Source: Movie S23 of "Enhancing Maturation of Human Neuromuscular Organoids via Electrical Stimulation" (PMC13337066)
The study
The authors grow 3D organoids containing spinal cord neurons and skeletal muscle from human induced pluripotent stem cells. Some are trained with repeated low-frequency electrical pulses for about a month from day 30; others are never paced. The groups are then compared for structure and function.

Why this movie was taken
It shows a day 60 non-paced control organoid in medium with 25 µM glutamate, one of a set with two trained groups. The line is apparently WTC-11 with GFP-tagged titin (the movie caption does not name it), but this is a greyscale transmitted-light view with no fluorescent marker. Single panel: one outer edge of the organoid, which should fill roughly half the frame, the rest being medium. The organoid sits in very little medium to limit drift. Methods give 10-min recordings at 0.096 s per frame; how this file's playback relates to that is not stated, and no clock is printed. Scale bar 50 µm.

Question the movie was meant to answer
Does the border of an untrained organoid move in glutamate, and if so how far, how often and how uniformly along its length?

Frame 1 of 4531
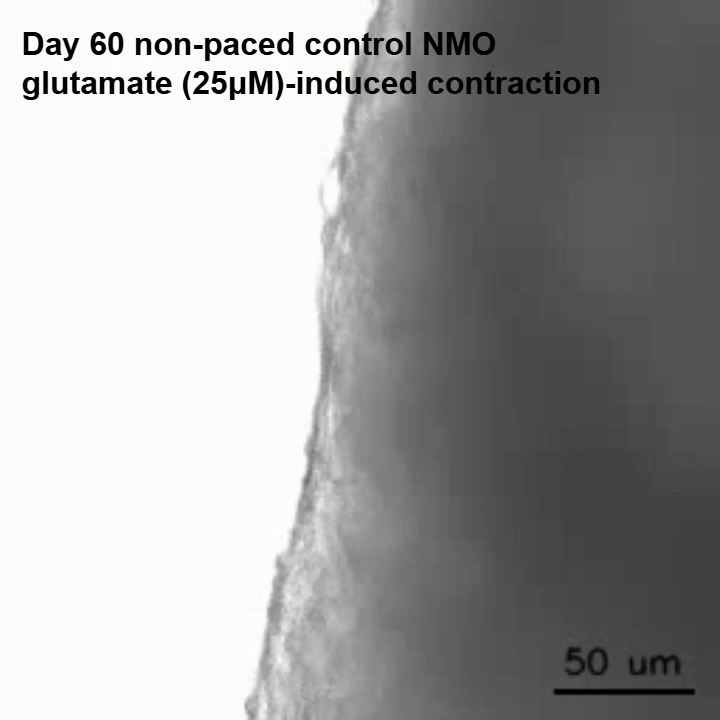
This neuromuscular organoid combines human spinal cord neurons and skeletal muscle fibres that have grown and wired together for 60 days without pacing. In such tissue, glutamate should open ionotropic receptors on motor neurons and the interneurons that drive them. Motor neurons that fire release acetylcholine at neuromuscular junctions; the muscle depolarises, its sarcoplasmic reticulum releases calcium, and its sarcomeres shorten. The fibres then pull on neighbouring cells and matrix, so displacement of the border is an indirect, mechanical readout of this whole chain. The test is whether 25 µM glutamate makes an untrained organoid pull on its edge, and whether fibres act together or in local patches. Movement alone would not separate nerve-driven contraction from spontaneous muscle twitching, since no blocker or pre-glutamate baseline is shown here.

At this instant the tissue has an intact, continuous border, gently curved, with a thin compact surface layer, a few small bumps and one clear, blister-like protrusion. Only this rim passes enough light to show texture; the thick interior is nearly opaque, so neurons, fibres and striations cannot be identified. Glutamate is already present, but one frame cannot tell whether the muscle is resting or shortened; this contour is simply the reference for later movement.

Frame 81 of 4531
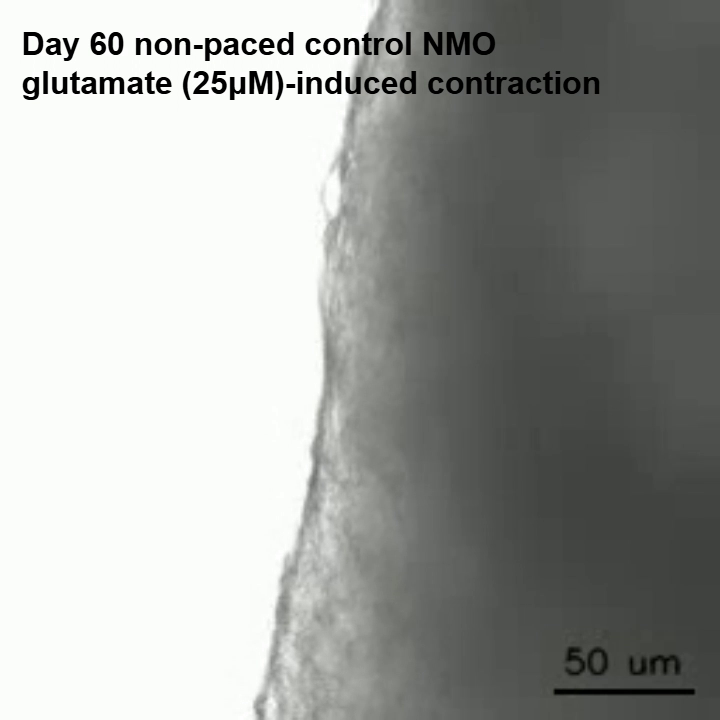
The untrained organoid's muscle has probably made two brief, local pulls on its edge. The border first holds nearly still, then the stretch farthest from the blister flicks inward by about 1.5 µm and returns within roughly a second if each movie frame is one recorded frame. By the latest frame, about two seconds after that flick, the same stretch has moved inward again, this time by about 3 µm, carrying its surface bumps and neighbouring rim tissue with it. Both movements shrink toward the blister, which shifts by less than 1 µm. Such abrupt onsets suggest twitches rather than steady drift: fibres under the far stretch shorten and drag the attached surface layer inward, while tissue near the blister is less involved.

Because the displacement falls off gradually along the border, a slight tilt or pivot of the loosely held organoid, perhaps driven by contraction elsewhere, could give the same pattern. The quick recovery of the first flick favours a twitch, though a pivot caused by contraction could also recoil. Glutamate is present throughout, so nothing here shows that these pulls were nerve-driven.

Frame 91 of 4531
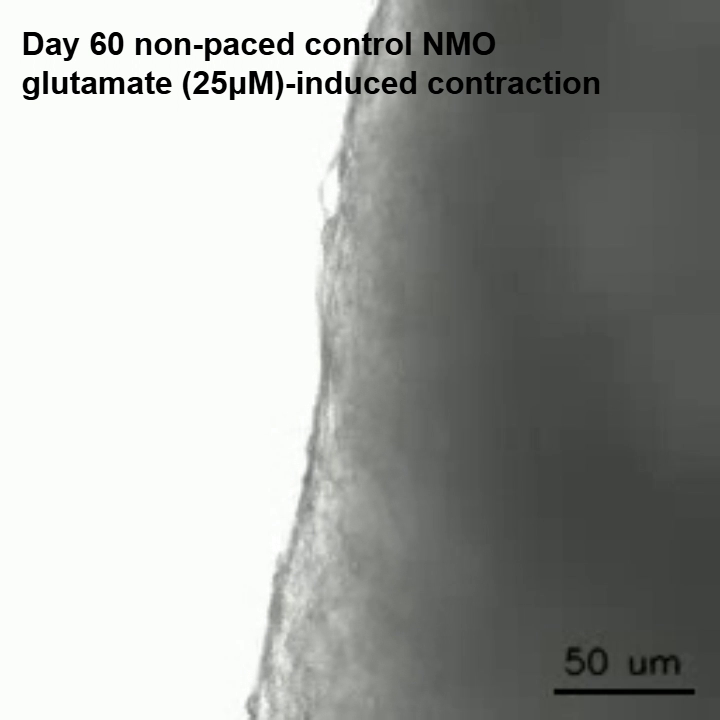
The muscle probably relaxes here, and the edge recoils. The stretch farthest from the blister moves back outward by about 3 µm, much the same distance it had been pulled in. The blister shifts by under 1 µm, so the return is graded along the border just as the pull was, and no new pull has begun by the latest frame.

A quick return favours a twitch over slow drift. Underneath, fibres would be pumping calcium back into the sarcoplasmic reticulum and their cross-bridges detaching, while stretched matrix, neighbouring cells and probably titin restore the resting shape. If each movie frame is one recorded frame, the recoil took under a second, plausible for skeletal muscle. The matching gradient still allows a contraction elsewhere to have briefly tilted the whole organoid. Two similar pulls within a few seconds suggest that the same group of fibres was activated repeatedly, but they say nothing yet about a lasting rhythm or nerve drive.

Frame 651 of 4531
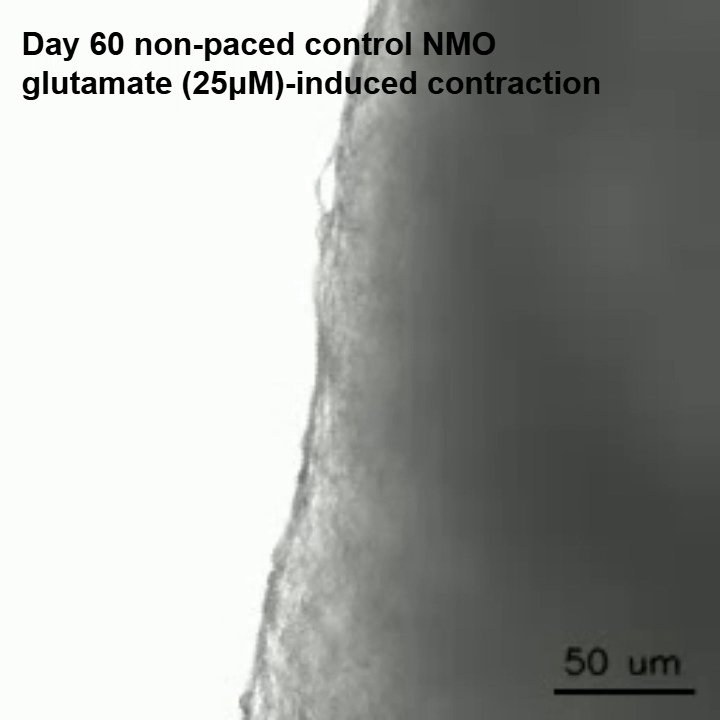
The muscle probably pulls on the far stretch again early in this interval, but more weakly than before. The stretch farthest from the blister moves inward by nearly 2 µm just after the earlier recoil, and much of that pull persists for about 3 s before letting go (if each movie frame is one recorded frame). A second inward movement of about 1 µm follows some 8 s after that. Both are largest at the far stretch and fade toward the blister, like the earlier twitches, so the same fibres, or the same pivoting of the organoid, are probably involved. The longer pull could be several twitches running together.

After that the organoid mostly creeps as a body. The blister, the surface bumps and the far stretch all end about 1–2 µm farther out, with a similar slide along the border toward the blister end. This shift builds up gradually with nearly the same contour, so passive settling or drift explains it better than fibre activity, and later pulls should be judged against this moved baseline.

The edge does not stay drawn in, so there is no lasting contracture despite continuing glutamate. Probably the motor neurons fire sporadically, or glutamate receptors desensitise and cells take glutamate up; immature or sparse junctions could also limit transmission. None of these can be distinguished here.

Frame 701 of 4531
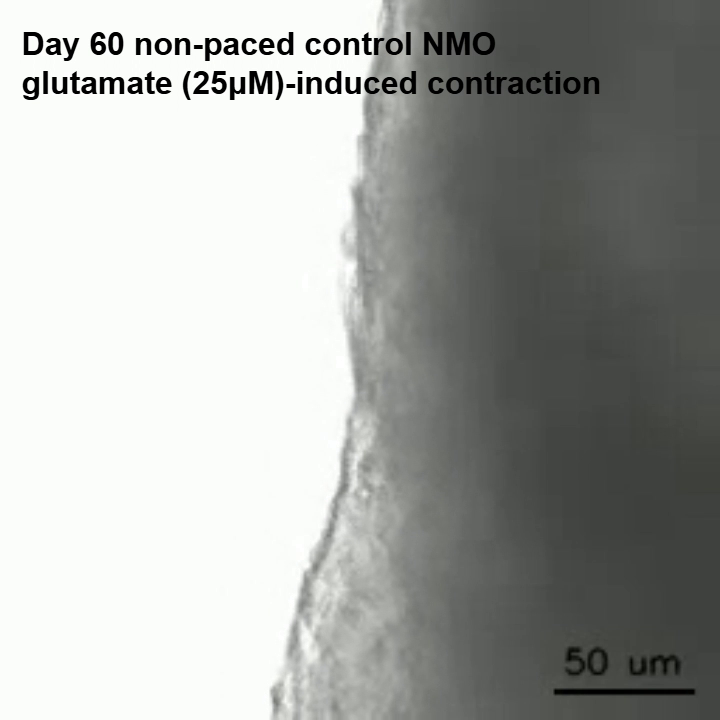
The untrained organoid's muscle now pulls on its whole visible edge, far harder than in the first twitch. The border holds almost still until just before the current frame, then moves inward by about 14 µm along the middle stretch, roughly 10 µm at the far end and less beyond the blister. If each movie frame is one recorded frame, this takes under a second, which fits active shortening rather than settling.

The border also bends: a notch forms mid-edge and the blister loses its clear outline. Uneven pulling by anchored fibres would fold the surface this way, whereas a rigid slide or tilt would not. Some rolling is still possible, since it could turn different tissue into view. Probably a burst of motor neuron firing recruited many fibres, or a strong contraction spread from deeper muscle, but glutamate's role remains untested. Relaxation has not yet been seen, so this could be a twitch or a longer hold.

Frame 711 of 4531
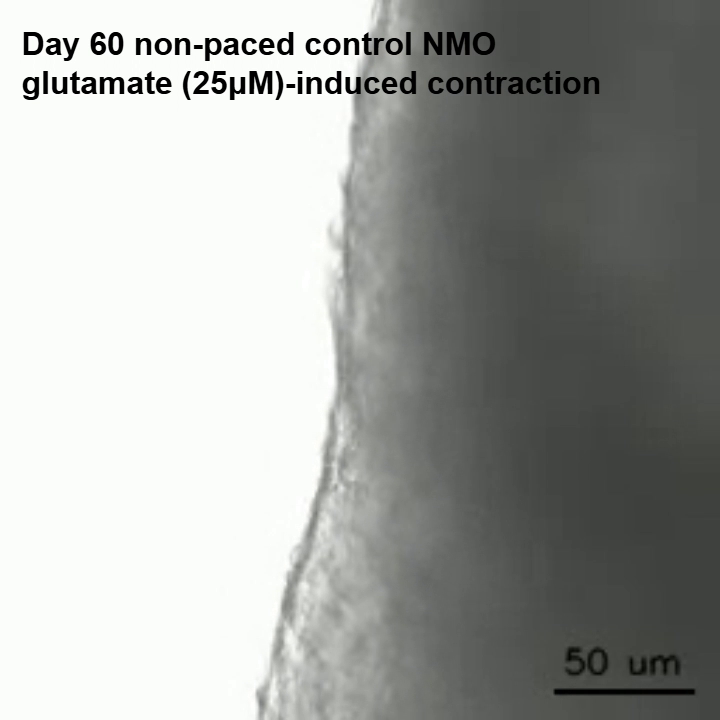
The muscle is probably letting go of its strong pull, but the edge has recovered only partly. The middle stretch, which had been drawn in farthest, moves back out by about 6–7 µm, roughly half the distance it was pulled; the two ends return by about 3–5 µm. The notch becomes shallower but persists, so the surface is unfolding as well as shifting. Rim tissue just inside the notch also moves outward, slightly more than the border itself, which suggests internal deformation, although some rolling could contribute.

This supports a transient contraction rather than a fixed hold. Probably calcium is being cleared and cross-bridges are detaching while stretched tissue recoils. If each movie frame is one recorded frame, recovery is incomplete after about a second, unlike the first twitch. Some fibres may still be active, or deformed tissue may recoil slowly; the remaining displacement cannot distinguish these.

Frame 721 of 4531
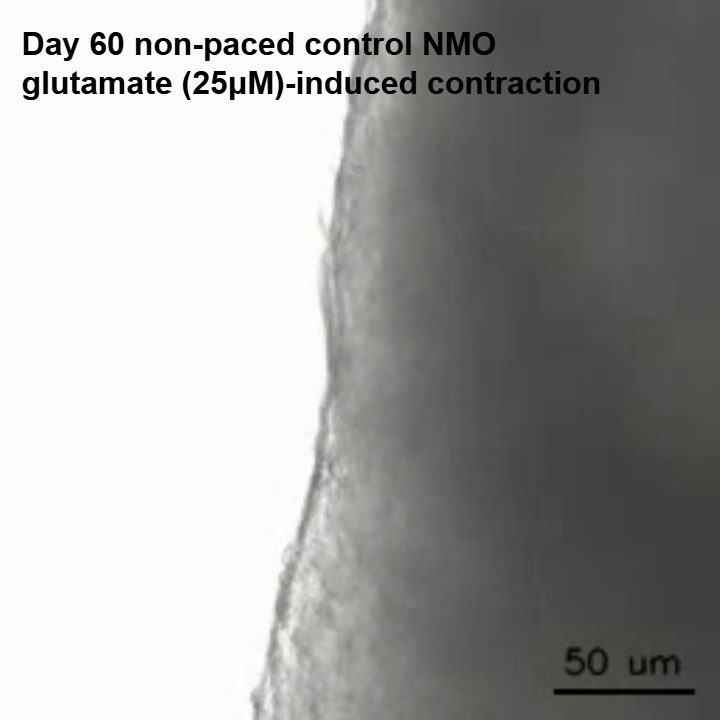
The muscle continues to relax, and most of the strong pull is now undone. The border beside the notch moves outward by another 5–6 µm, the notch itself by about 3–4 µm, and the two ends by about 1–3 µm. Added to the earlier recoil, the middle recovers most of its roughly 14 µm inward pull, while the notch becomes a shallow dip and a small surface strand beside it straightens. The border therefore unfolds unevenly, as expected if the fibres slackened most where they had pulled hardest, though some rolling back could contribute.

The outward movement is slower than in the first second of recovery, and the middle is still a few micrometres short of where it rested before the pull. If each movie frame is one recorded frame, most of the recovery took under two seconds. That weakens the idea of a lasting hold. The slower tail than after the first twitches probably reflects fibres switching off at different times, or viscous recoil of heavily deformed tissue. The leftover fold could be either.

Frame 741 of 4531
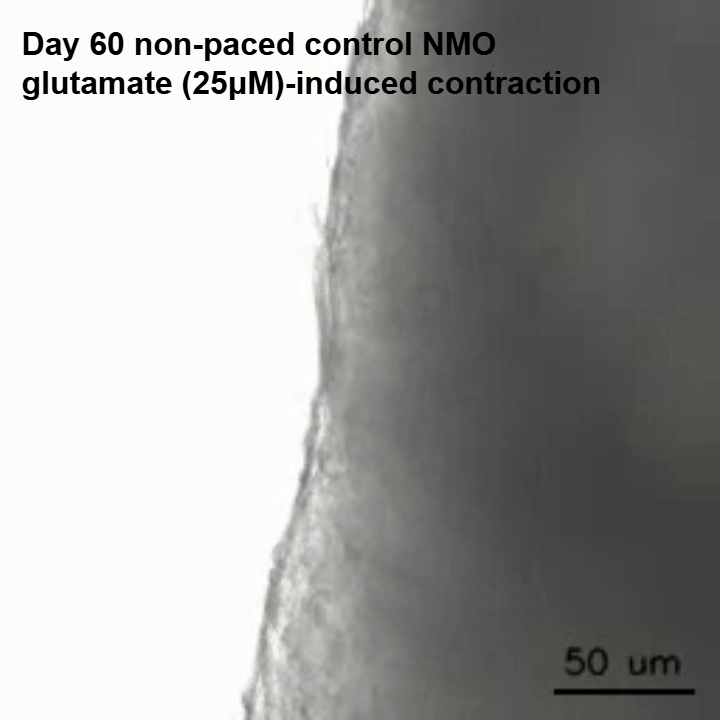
The organoid's muscle and matrix keep recoiling. The border moves outward again, by about 3 µm in the middle, 4 µm at the end away from the strand and 2–3 µm at the opposite end. The lagging far end largely catches up with the middle.

The recovery is not smooth near the blister. Less than a second into the interval the rim there unfolds, and the blister shows again as a clear loop with a dark crease at its base. The blister end then moves back inward by about 1 µm and the loop folds into a strand once more, while the far end is still moving outward. Perhaps a few fibres there twitch again while others relax, or the loosely held organoid pivots as tension shifts across it. That the strand and the loop replace each other shows that the strand is the blister's thin wall, folded or turned out of profile. Slow viscous recoil fits the continuing outward movement elsewhere, although settling or rolling could contribute. The shallow dip persists, and the blister is folded again by the latest frame, so regaining position has not fully restored the original contour.

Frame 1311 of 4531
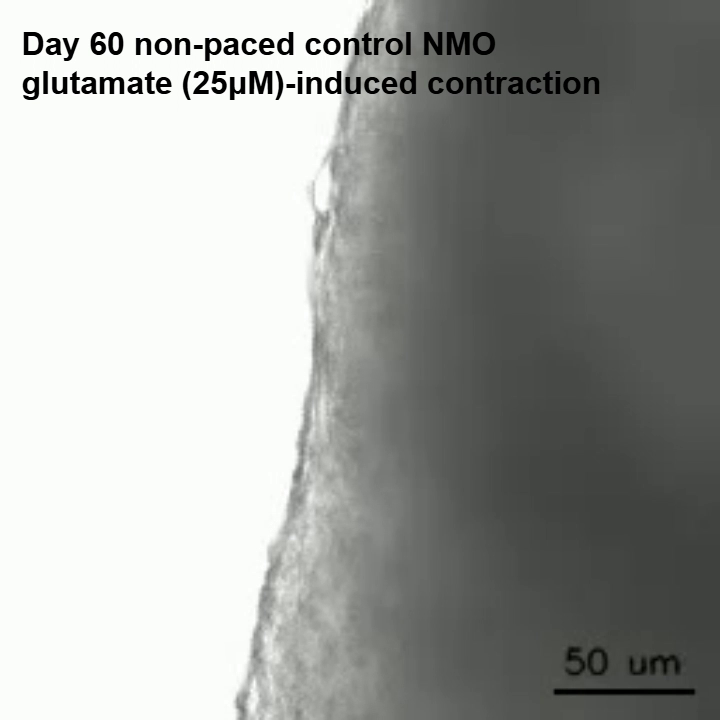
The organoid completes its recovery from the strong pull and then rests. The border reaches its position before the pull within about a second if each movie frame is one recorded frame, and the blister reopens as a clear loop in that same second, so the earlier fold was reversible. After that the border creeps out by only about another 1 µm over the next ten seconds or so, giving roughly 2 µm in all and much the same amount along its length. The blister slides back along the edge, away from the far stretch, over a similar or longer time, and the dip largely flattens.

Relaxed muscle no longer compresses the surface, so elastic and viscous recoil of matrix and cells could reopen the blister. Rolling back would also restore it to profile, and the changed rim texture keeps that possible. The slow last micrometre looks more like tissue settling than fibres still switching off.

The edge then stays nearly still, without another lasting contraction or any clear twitch. Glutamate is therefore not producing obvious sustained shortening. Sparse firing, receptor desensitisation or weak transmission remain possible explanations.

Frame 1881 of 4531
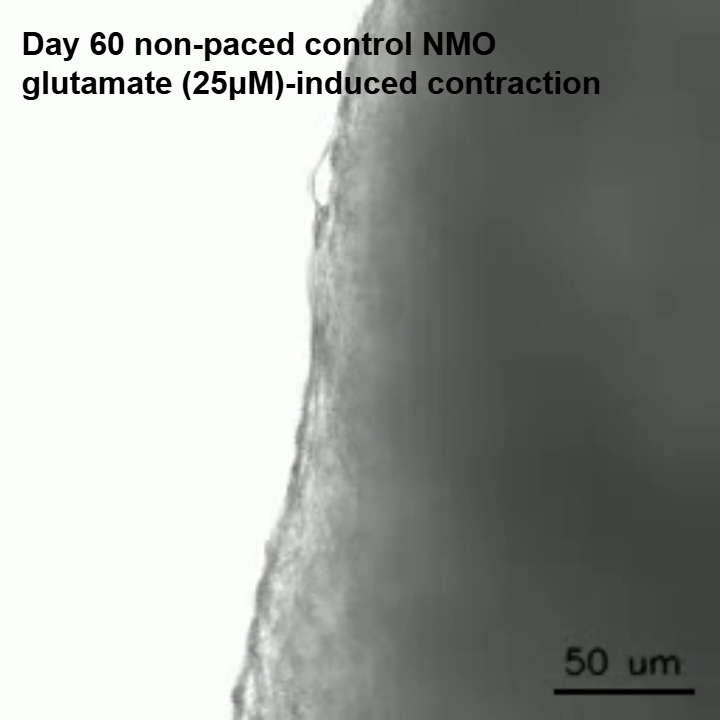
The muscle makes no second strong pull, although one small tug is visible late in the interval. The border holds nearly still at first, then creeps. By the end, the blister and rim tissue have slid about 2 µm along the border, away from the far stretch, which itself lies about 1–2 µm farther out. The slide is outward and along the edge, with little change in contour, so passive settling or slight rolling explains it better than fibres shortening beneath the rim.

Shortly before the latest frame the far stretch flicks inward by about 1 µm and returns within about a second and a half at most (if each movie frame is one recorded frame), with about half that movement near the blister. Its speed and gradient resemble the small twitches near the start, so the same fibres may have been activated weakly, or the organoid pivoted briefly.

The blister keeps its clear outline and the deep notch does not return, so the surface recovery is lasting. This adds almost another minute without an obvious large contraction. Strong pulls therefore look isolated so far rather than rhythmic, as expected if motor neuron drive or junctional transmission is sporadic.

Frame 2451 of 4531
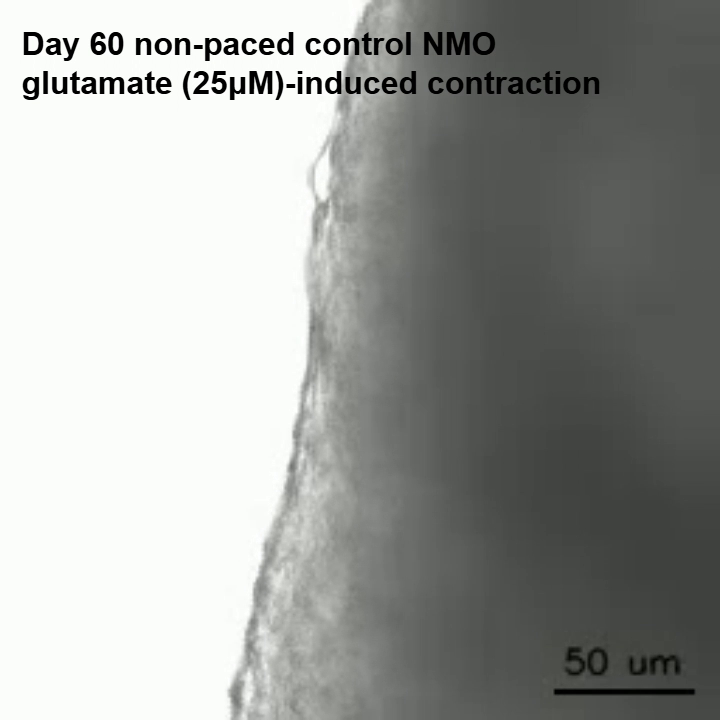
The untrained organoid's muscle remains essentially at rest, with no further strong pull; any flicks of the far stretch stay at or below about 1 µm. The border creeps outward by about 1–2 µm along the far stretch, the blister slides about 2 µm along the edge away from it, and the contour is otherwise unchanged. The shift continues the earlier slow movement, so settling or slight rolling explains it better than fibre activity. The notch has not reopened and the edge shows no inward trend, so resting muscle tone is not visibly building up in glutamate.

If each movie frame is one recorded frame, more than two minutes have passed since the edge recovered from the strong pull, without another like it. Constant glutamate is therefore not driving steady, frequent contraction here. Other immature spinal networks fire in spontaneous bursts, for example in cultured embryonic rodent spinal cord, where blocking synaptic excitation stops them [PMC7198714]. Occasional bursts of that kind may explain the isolated pull, but so could contraction arising in the muscle itself.

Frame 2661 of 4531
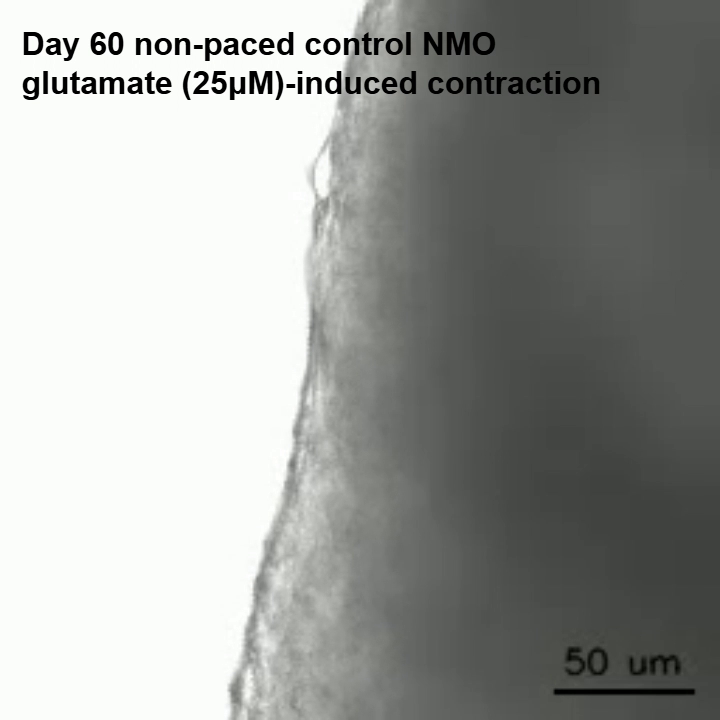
The organoid's muscle makes one small, brief pull on the far stretch, and is otherwise at rest. The far stretch flicks inward by about 1.5 µm shortly before the end of the interval and is back within about a second and a half at most, if each movie frame is one recorded frame. The middle moves by about 1 µm and the blister hardly at all, the same gradient as the small twitches near the start. That fits a weak contraction of the same group of fibres, though a brief pivot of the loosely held organoid would look alike.

Outside that flick the far and middle stretches hold their position, and the blister shifts by only about 1 µm along the border in the direction of its earlier slide, which fits residual settling. About three minutes have now passed since the edge recovered from the strong pull, and whatever triggered it has not visibly recurred at full strength despite continuing glutamate. The small tug suggests that the fibres remain excitable and that too few are recruited to move the whole rim. The motor neurons could be firing weakly, or the muscle could be twitching on its own; this border cannot tell these apart.

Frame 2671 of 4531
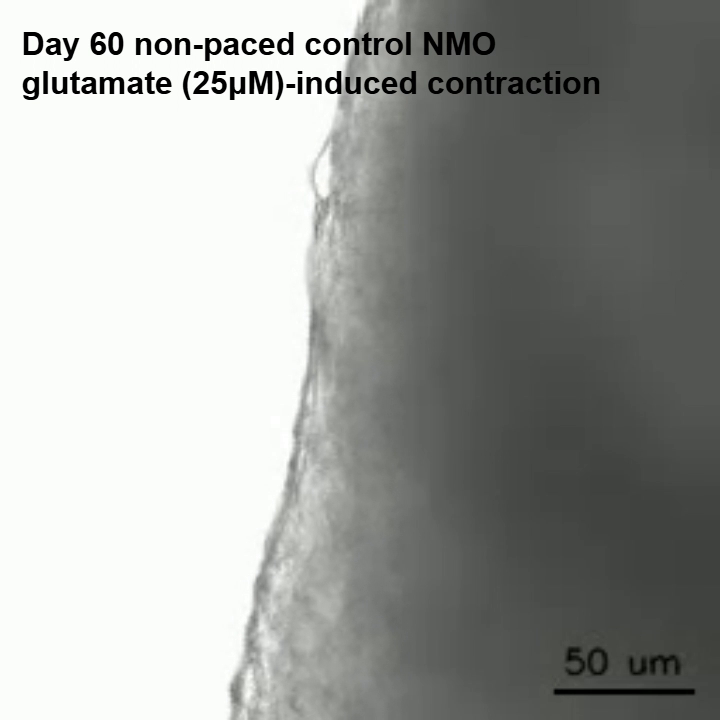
The organoid's muscle stays at rest, with no visible pull on its edge. The border, its small bumps and the blister all hold position to well within 1 µm. The rim's texture changes slightly under the far stretch, but without a matching shift of the border, so it is not evidence that fibres shortened there; video compression could account for it.

If each movie frame is one recorded frame, this is only about a second. The moments compared are close enough together to make a strong pull like the earlier one unlikely here, because its deformation took several seconds to recover. A submicron twitch could still escape notice. Glutamate remains present without visible border movement, so this second shows only that the small tug a few seconds earlier has not run straight into another. It cannot show whether the motor neurons are silent or the muscle is failing to respond.

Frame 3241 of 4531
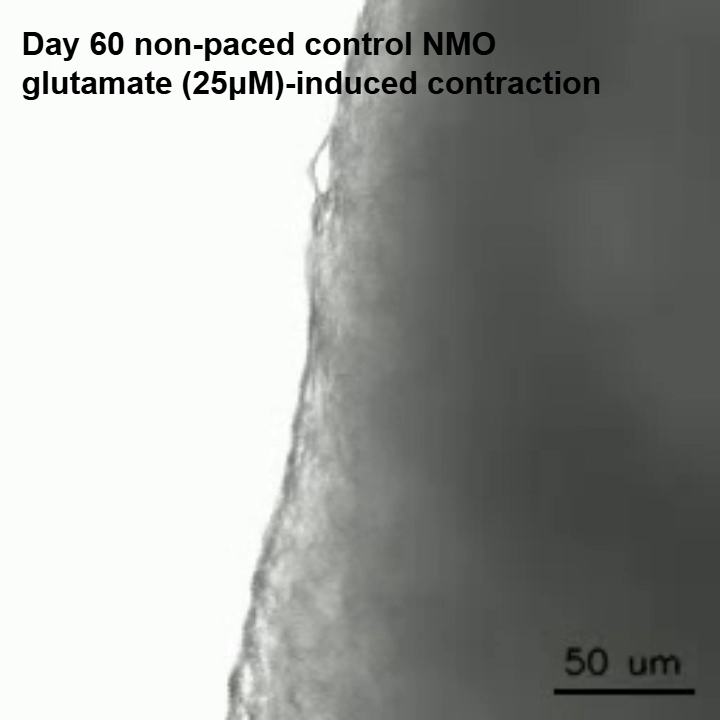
The untrained organoid's muscle makes a series of small pulls on the far stretch, then goes quiet; no strong pull occurs. Over the first 20 s or so (if each movie frame is one recorded frame) the far stretch flicks inward by about 1 µm at least five times, a few seconds apart, returning each time. The middle moves a little less and the blister hardly at all. This is the gradient of the earlier small twitches, and repeated brief tugs with full recovery fit weak, repeated recruitment of one group of fibres better than settling. Brief pivoting driven by contraction elsewhere is the main alternative.

Underneath, the slow drift continues: the far stretch ends about 1 µm farther out and the blister about 2 µm farther along the edge in its earlier direction. The blister's thin wall looks more angular, probably because slight rolling changes its profile, though a small change in surface tension could do the same.

This adds about 55 s, making nearly four minutes without another strong pull. Continued glutamate is therefore not producing a regular rhythm of strong contractions at this edge, but the muscle is not silent. Clustered small tugs could reflect a short run of weak motor neuron firing, or local spontaneous twitching; recruiting too few fibres would explain why the whole rim does not move.

